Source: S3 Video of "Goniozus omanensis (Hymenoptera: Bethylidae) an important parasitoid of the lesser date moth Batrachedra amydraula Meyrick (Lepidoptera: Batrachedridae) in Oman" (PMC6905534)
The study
The authors describe a small bethylid wasp from its morphology and DNA sequences, and summarise its life history and its use against a date palm pest. Its larvae feed externally on paralysed moth caterpillars, then leave the host and pupate inside white silken cocoons. Adults are mostly very dark brown-black; females measure about 1.7-2.8 mm.

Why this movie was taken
It illustrates the cocoon and adult part of the life cycle, alongside videos of culture and release, and of mating. It is a single-panel, colour, magnified view of a group of cocoons, with no labels, stains or experimental treatment. Host species, temperature, frame interval and playback speed are not stated. A bar marked "200" has no legible unit; it stays the same size although the magnification differs between first and last frames, so it should not be used for measuring. Only about one frame in three is distinct.

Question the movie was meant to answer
What do the wasps in and around the cocoons do during the recording, and do the cocoons change?

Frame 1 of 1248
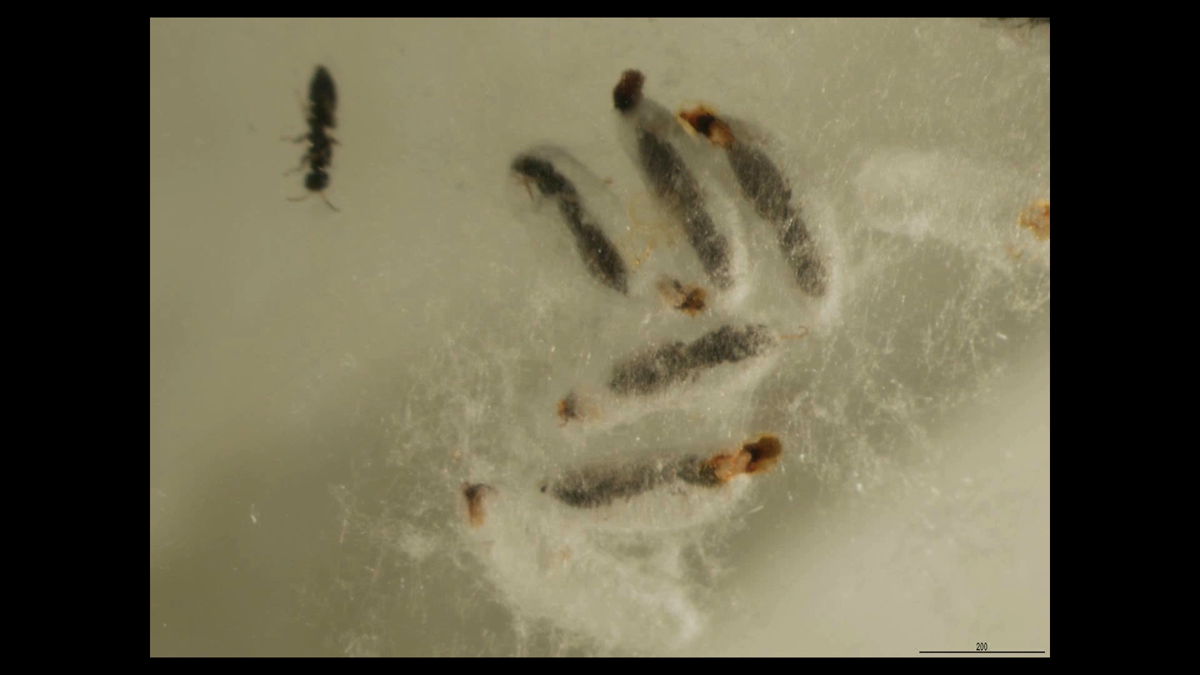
This is a Goniozus brood at the end of development. After feeding on the outside of a paralysed caterpillar, the sibling larvae leave the host and spin silk from their labial glands. Each then pupates in its own cocoon, where the pale pupa becomes a dark, hardened adult that must work its way out. In other Goniozus, males usually emerge before females and mate with their sisters before dispersal (PMC4206244), so this is where development passes into reproduction. With no treatment applied, the recording asks whether these wasps stir, emerge or visit one another, and whether the silk gets opened.

The brood is already late in this sequence. Five cocoons hold dark bodies, so their occupants are probably pigmented pupae nearing eclosion or adults that have not yet left. The most advanced seems to be the one under the thinnest silk, whose waist and bent-down head with appendages are already adult in form. In the cocoon farthest from the three upright ones, a small, sharp dark tip lies outside a pale silk rim that bounds the veiled body, so that end may already be open. One fully formed adult stands outside, legs and antennae spread; whether it came from this group is unknown. Pale silk without a dark occupant nearby may be vacated cocoons or loose webbing. The brown-orange masses at several cocoon ends are probably meconium, the larval gut waste voided before pupation, perhaps with shed skins. A single frame cannot show who is active.

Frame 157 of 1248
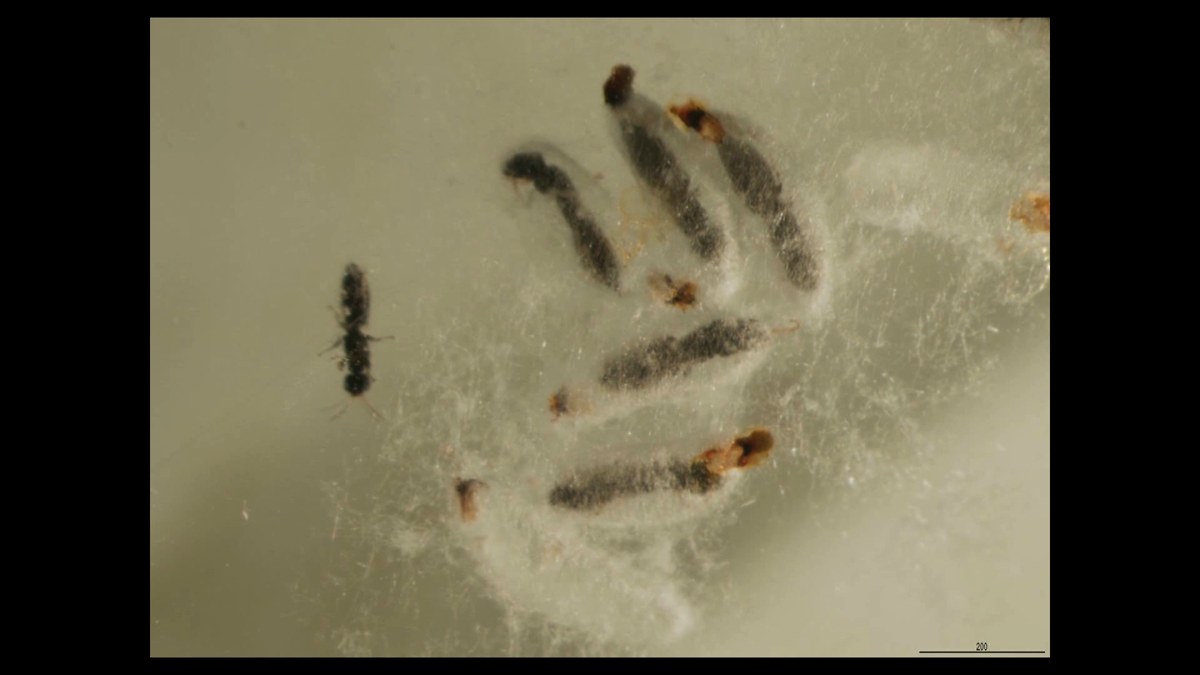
The free adult is walking and probably sampling its surroundings, but it has not yet engaged with the brood. It advances head-first about one and a half body lengths along the clear ground beside the cocoons, quickest at the start. It veers slightly toward them midway, then straightens without touching one. Its antennae spread and change angle as it goes; in other parasitoid wasps they read touch and odour, so this may be a search for siblings or mates, though plain exploration looks the same. Its sex is unclear.

Several enclosed wasps also prove alive and mobile. The farthest occupant draws its dark tip back inside the pale silk rim, and its tapered end, probably the abdomen, becomes blunter and more angular. The middle upright occupant abruptly pulls up its lower end late in the interval, around frame 118, by roughly a tenth of its length, and keeps it there. Under the thinnest silk, the appendages near the bent head shift subtly. All three changes exceed the slight drift of the group and favour adults awaiting emergence over quiescent pupae. No cocoon visibly opens.

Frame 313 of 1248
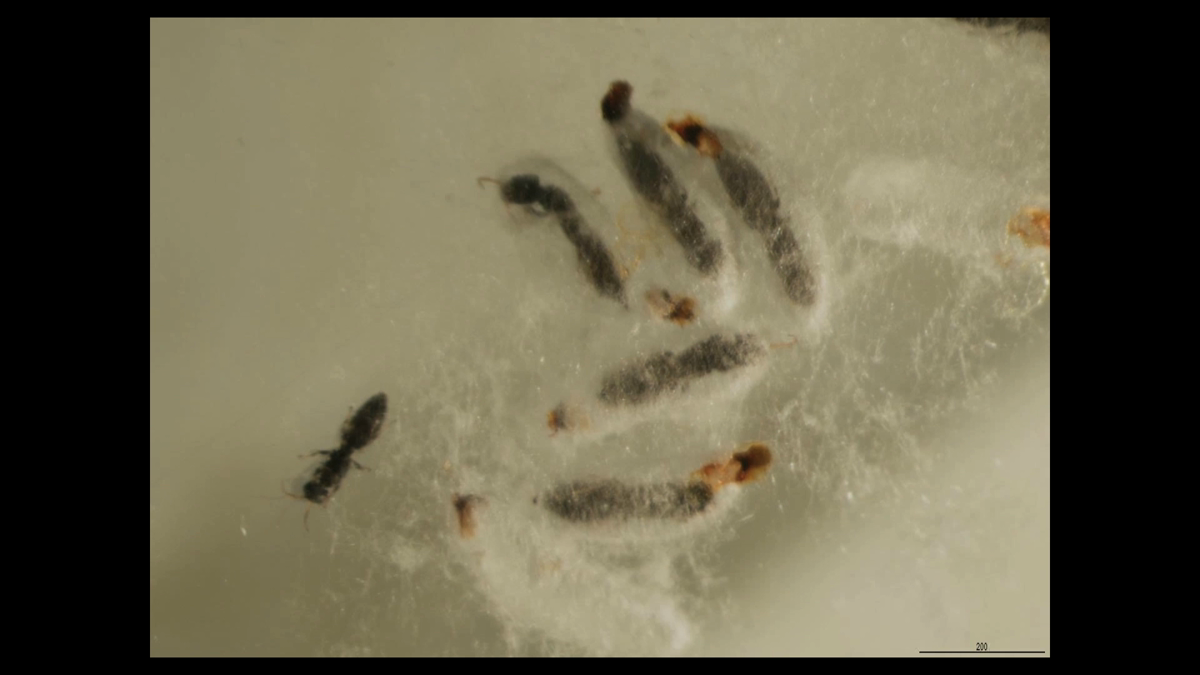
The wasp under the thinnest silk is clearly a living adult, and may be near emergence. It lifts its bent head, opening a pale gap beneath its forebody, and by the end holds an antenna out in front. The antenna seems to reach past the faint cocoon edge, so the silk there may be breached. However, such thin silk hides its own margin, and no hole or chewing is visible.

The farthest occupant keeps working too: its small dark tip reappears outside the pale rim, fades and returns, while the opposite end bends away from the waste mass and then straightens against it. It is probably shifting or turning by flexing its body.

The middle upright occupant bends its lower end sharply to one side around frame 271, and a limb-like strand then shows beside it before the body straightens. A part that hinges so freely is probably the head, so this too looks like a living adult. The outermost upright wasp and the one beside the hooked thread do not move.

The free adult ignores them all. It walks on slowly, angles briefly toward the brood, then pivots away without contact, which weakens the idea of a directed search for siblings.

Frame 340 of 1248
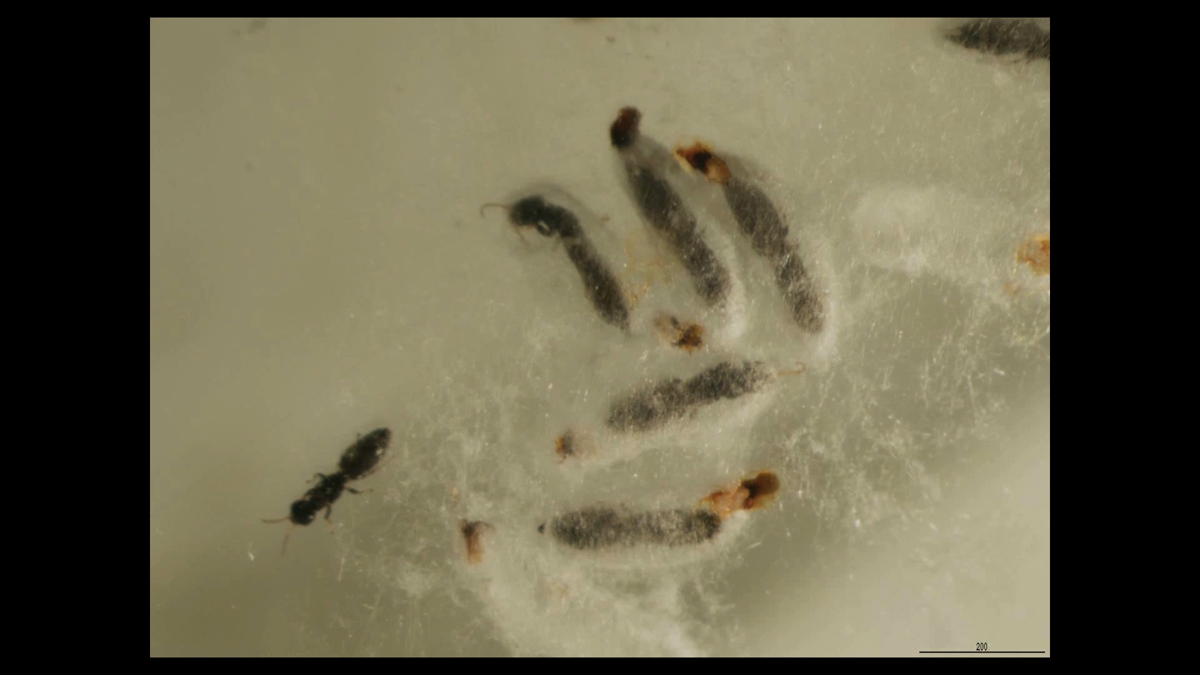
The wasp under the thinnest silk stays active but does not emerge. Its antenna still projects forward past the faint silk edge, and a second slender appendage, an antenna or foreleg, now shows beneath the head. Late in the interval its head and forebody form a smoother arch and its abdomen looks broader and less pinched. It is probably flexing or rolling inside the silk, which could help it brace to leave, but no forward exit or tear is visible.

The next cocoon below may hold another ready adult. The thin, hooked thread beyond its end resembles the other wasps' antennae, so it may be probing through the silk, though it hardly moves and could be loose fibre. The farthest occupant is now nearly still, its dark point persisting.

The free adult pivots slightly farther from the brood, antennae forward, almost in place. As the view shifts, more of another dark body appears at the edge, so the group probably exceeds five.

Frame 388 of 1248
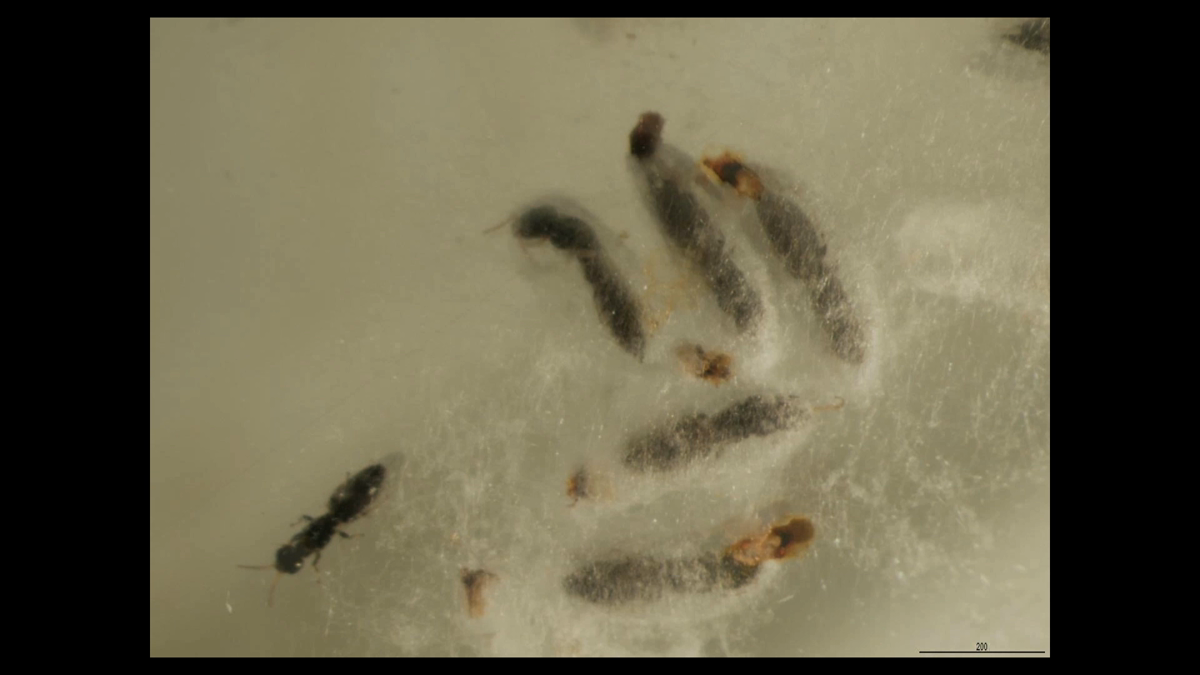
The brood remains in a pre-emergence state, with its enclosed adults shifting position inside the silk rather than leaving it. The farthest occupant moves again: the dark point at its narrow end, which persisted through the first half, is gone in the later part, and its opposite end looks narrower and bends up toward the waste mass. It has probably drawn the tip of its tapered end, more likely abdomen than head, back inside the pale silk rim while flexing or turning, although softer focus could hide so small a part.

The wasp under the thinnest silk also adjusts. The pale gap beneath its forebody closes, its antenna straightens and tilts slightly downward, and a slender limb lies across its waist. Its body advances no farther, so this looks like repositioning, not exit.

The hooked thread stays fixed, which gives no added support to its being a probing antenna. The free adult stands in place, antennae forward; its apparent growth, like the group's, is magnification. No cocoon visibly opens.

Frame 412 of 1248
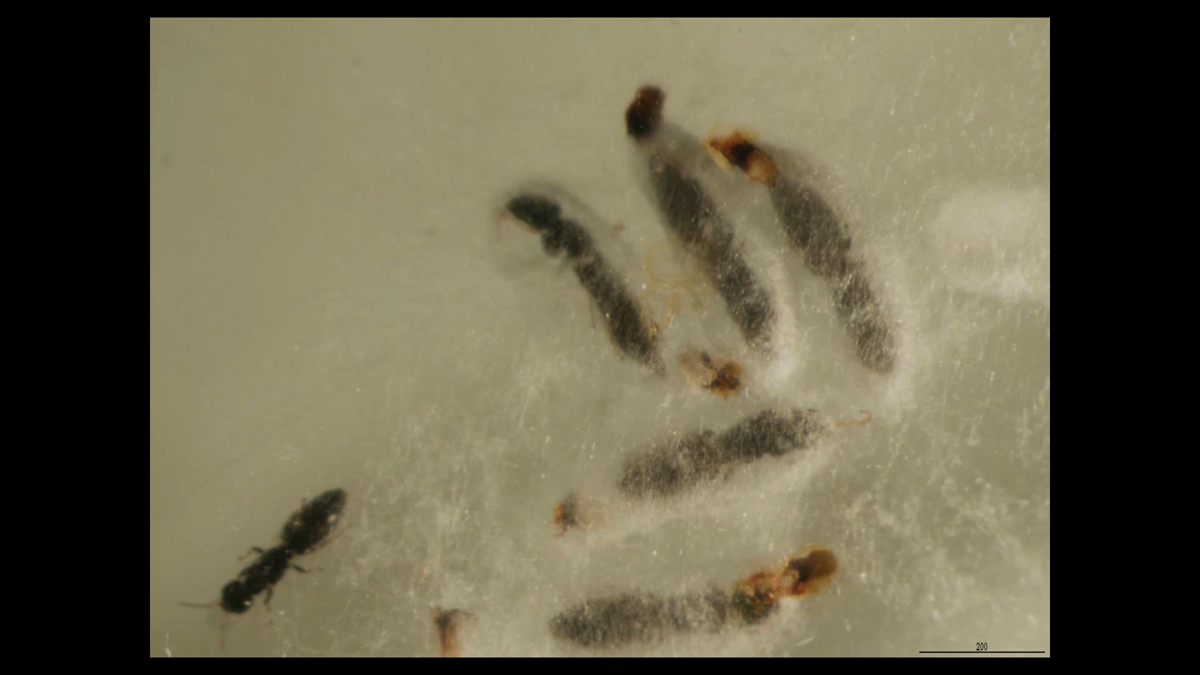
The wasp under the thinnest silk makes the only clear movement, and it is still repositioning rather than leaving. Its antenna first turns down from its straight forward reach and by the end curves close in front of the face. Late in the interval the smooth arch of the forebody breaks up: the head and thorax separate at a distinct notch, and the whole body lies straighter. Muscles are probably flexing the neck and waist joints, perhaps with some rolling, as an adult might do when testing or bracing against its cocoon.

Sharper focus now shows a faint silk outline curving around the head, with the antenna at or inside it. This weakens the earlier suggestion of a breach; no hole or chewing is visible.

The other enclosed wasps show no clear movement of their own, and the hooked thread keeps its shape. The free adult holds its stance, antennae forward, its displacement mostly explained by magnification and reframing. Activity therefore remains individual, without any contact between wasps.

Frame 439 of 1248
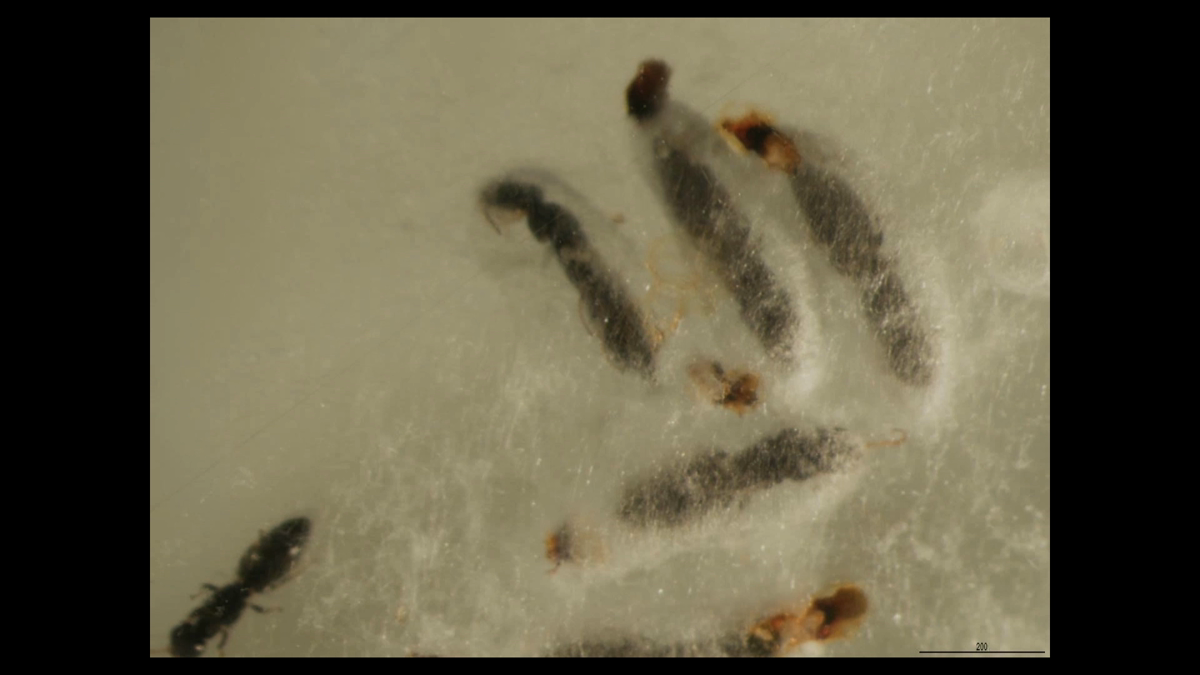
The wasp under the thinnest silk is still working its body within the cocoon, with no sign yet that it is getting out. Its head, set off by a notch before, tips down again, so head and forebody form a hooked arch with an antenna hanging beneath the face. Behind a now more distinct waist, its abdomen looks broader, and the pointed tip becomes blunt. Together these suggest flexion at neck and waist plus a partial roll or curling of the abdomen, although changing focus could alter the tip's outline. Allowing for magnification, the body may also sit slightly farther forward, by a small fraction of its length. The faint silk still curves around the head, so this fits bracing or turning better than exit.

The upright neighbours and the wasp beside the hooked thread stay still. The free adult also stands its ground, its apparent displacement explained by magnification. The farthest cocoon is leaving view, so its occupant's activity can no longer be judged.

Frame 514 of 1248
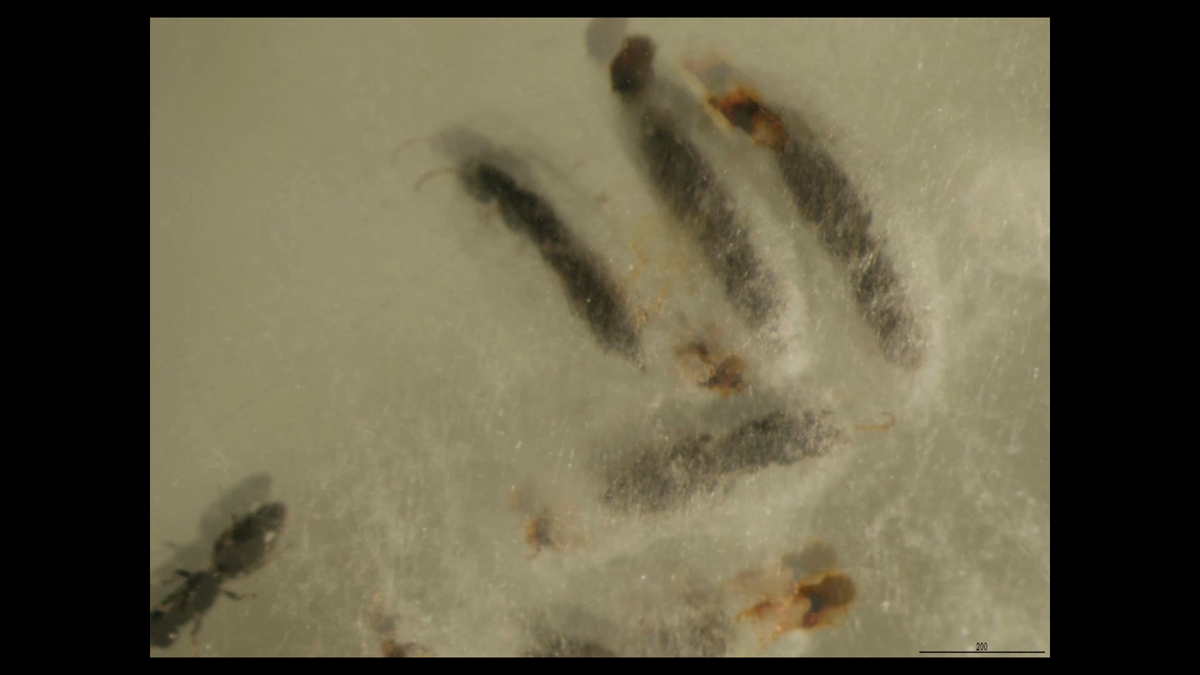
The wasp under the thinnest silk switches from flexing its body to reaching forward, a probing movement that fits an adult ready to emerge. Its hooked forebody holds at first and then straightens near the middle of the interval. The antenna, until now hanging beneath the face, swings ahead and extends as a long downward curve. The broad abdomen and the limb arched beside it also become a narrower, smoother outline, probably through a partial roll. The abdomen tip keeps its place near the waste, so the wasp is extending its neck and forebody rather than crawling out. The antenna again seems to reach past the faint silk margin, reopening the possibility of a breach, but no hole or chewing is visible.

The farthest occupant begins to curl, although most of it is out of view. Its end that lay against the waste mass pulls away just after mid-interval, around frame 484, leaves a clear gap there and then rises as a rounded bend.

The paired antennae and shadow bodies at the end are two overlapping views, not new wasps or limbs. The other neighbours stay still, the hooked thread is unchanged, and the free adult holds its stance without contact.

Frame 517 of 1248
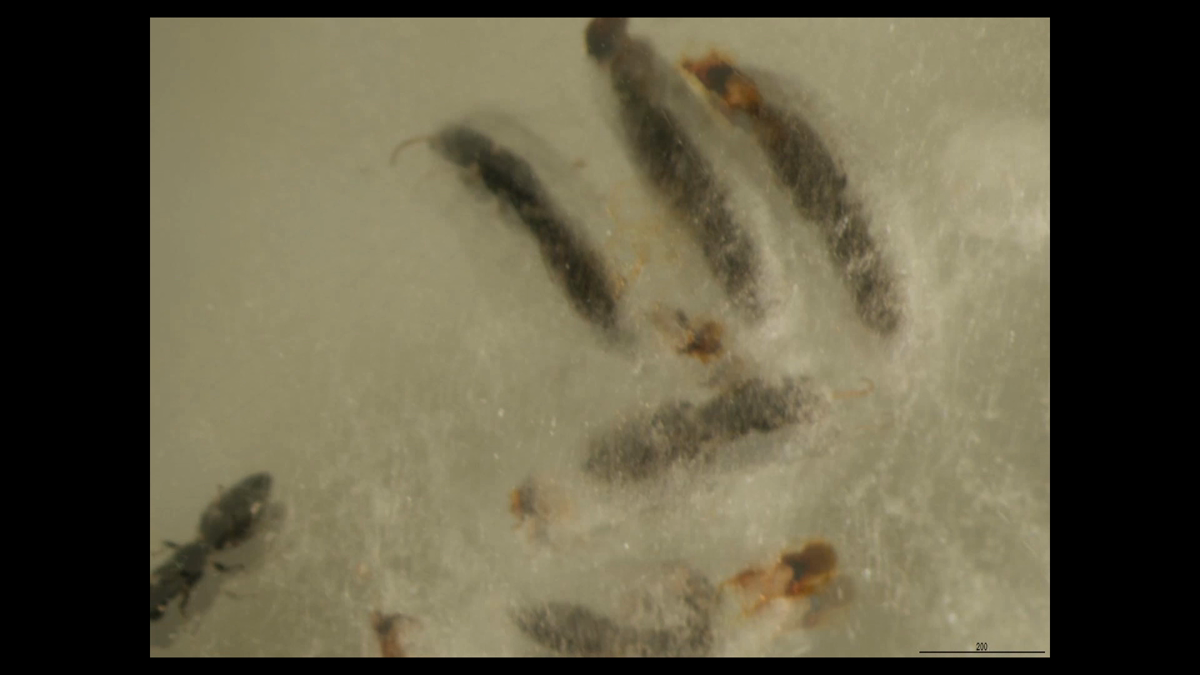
Most of the brood makes no clear movement of its own over this very brief interval. The wasp under the thinnest silk holds its forward reach, with forebody extended and antenna curving down ahead of the face. Antenna, head and abdomen tip shift together with the neighbouring cocoons and fixed waste, so this is reframing rather than crawling. The duplicate bodies and antennae resolve into single ones, supporting the reading that they were overlapping views. Holding the reach fits a pause between bouts of flexing, but the interval is too short to show that it has stopped trying to leave, and no opening is visible.

More of the farthest occupant is back in view, still enclosed and now strongly bent. The end nearest the waste mass has left it and turns upward, whereas before the cocoon was cropped the body lay nearly straight with that end against the waste. The wasp has therefore folded while mostly out of sight, probably at the start of a turn. The hooked thread keeps its shape, and the free adult stays in place without contact.

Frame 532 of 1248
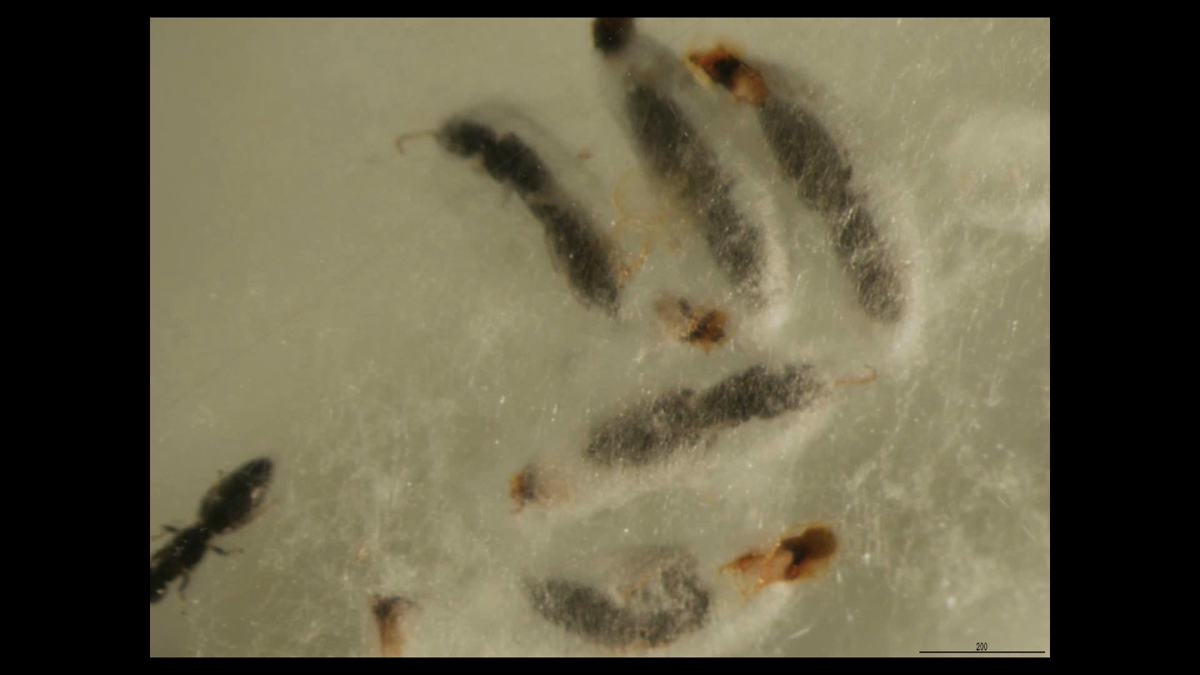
The wasp under the thinnest silk ends its pause and goes back to working its body in place, still short of emergence. Its long, down-curved antenna draws into a shorter reach with a hooked tip around the middle of the interval. At about the same time the smooth forebody breaks into head and thorax with a notch between them, and the abdomen looks fuller behind a clearer waist. The abdomen tip stays near the waste, so the wasp is probably flexing its neck and rolling slightly rather than crawling. Sharper focus exaggerates the body outline, but it would not bend an antenna. No hole or chewing is visible.

The farthest occupant, now wholly in view, is strongly curled inside its silk and tightens the curl: its upturned end leans back over the rest of the body. It has therefore not left, and it is still turning. In the middle upright cocoon, a pale gap now separates the occupant from the dark mass at the end, supporting its reading as waste. The other enclosed wasps and the free adult make no clear movement.

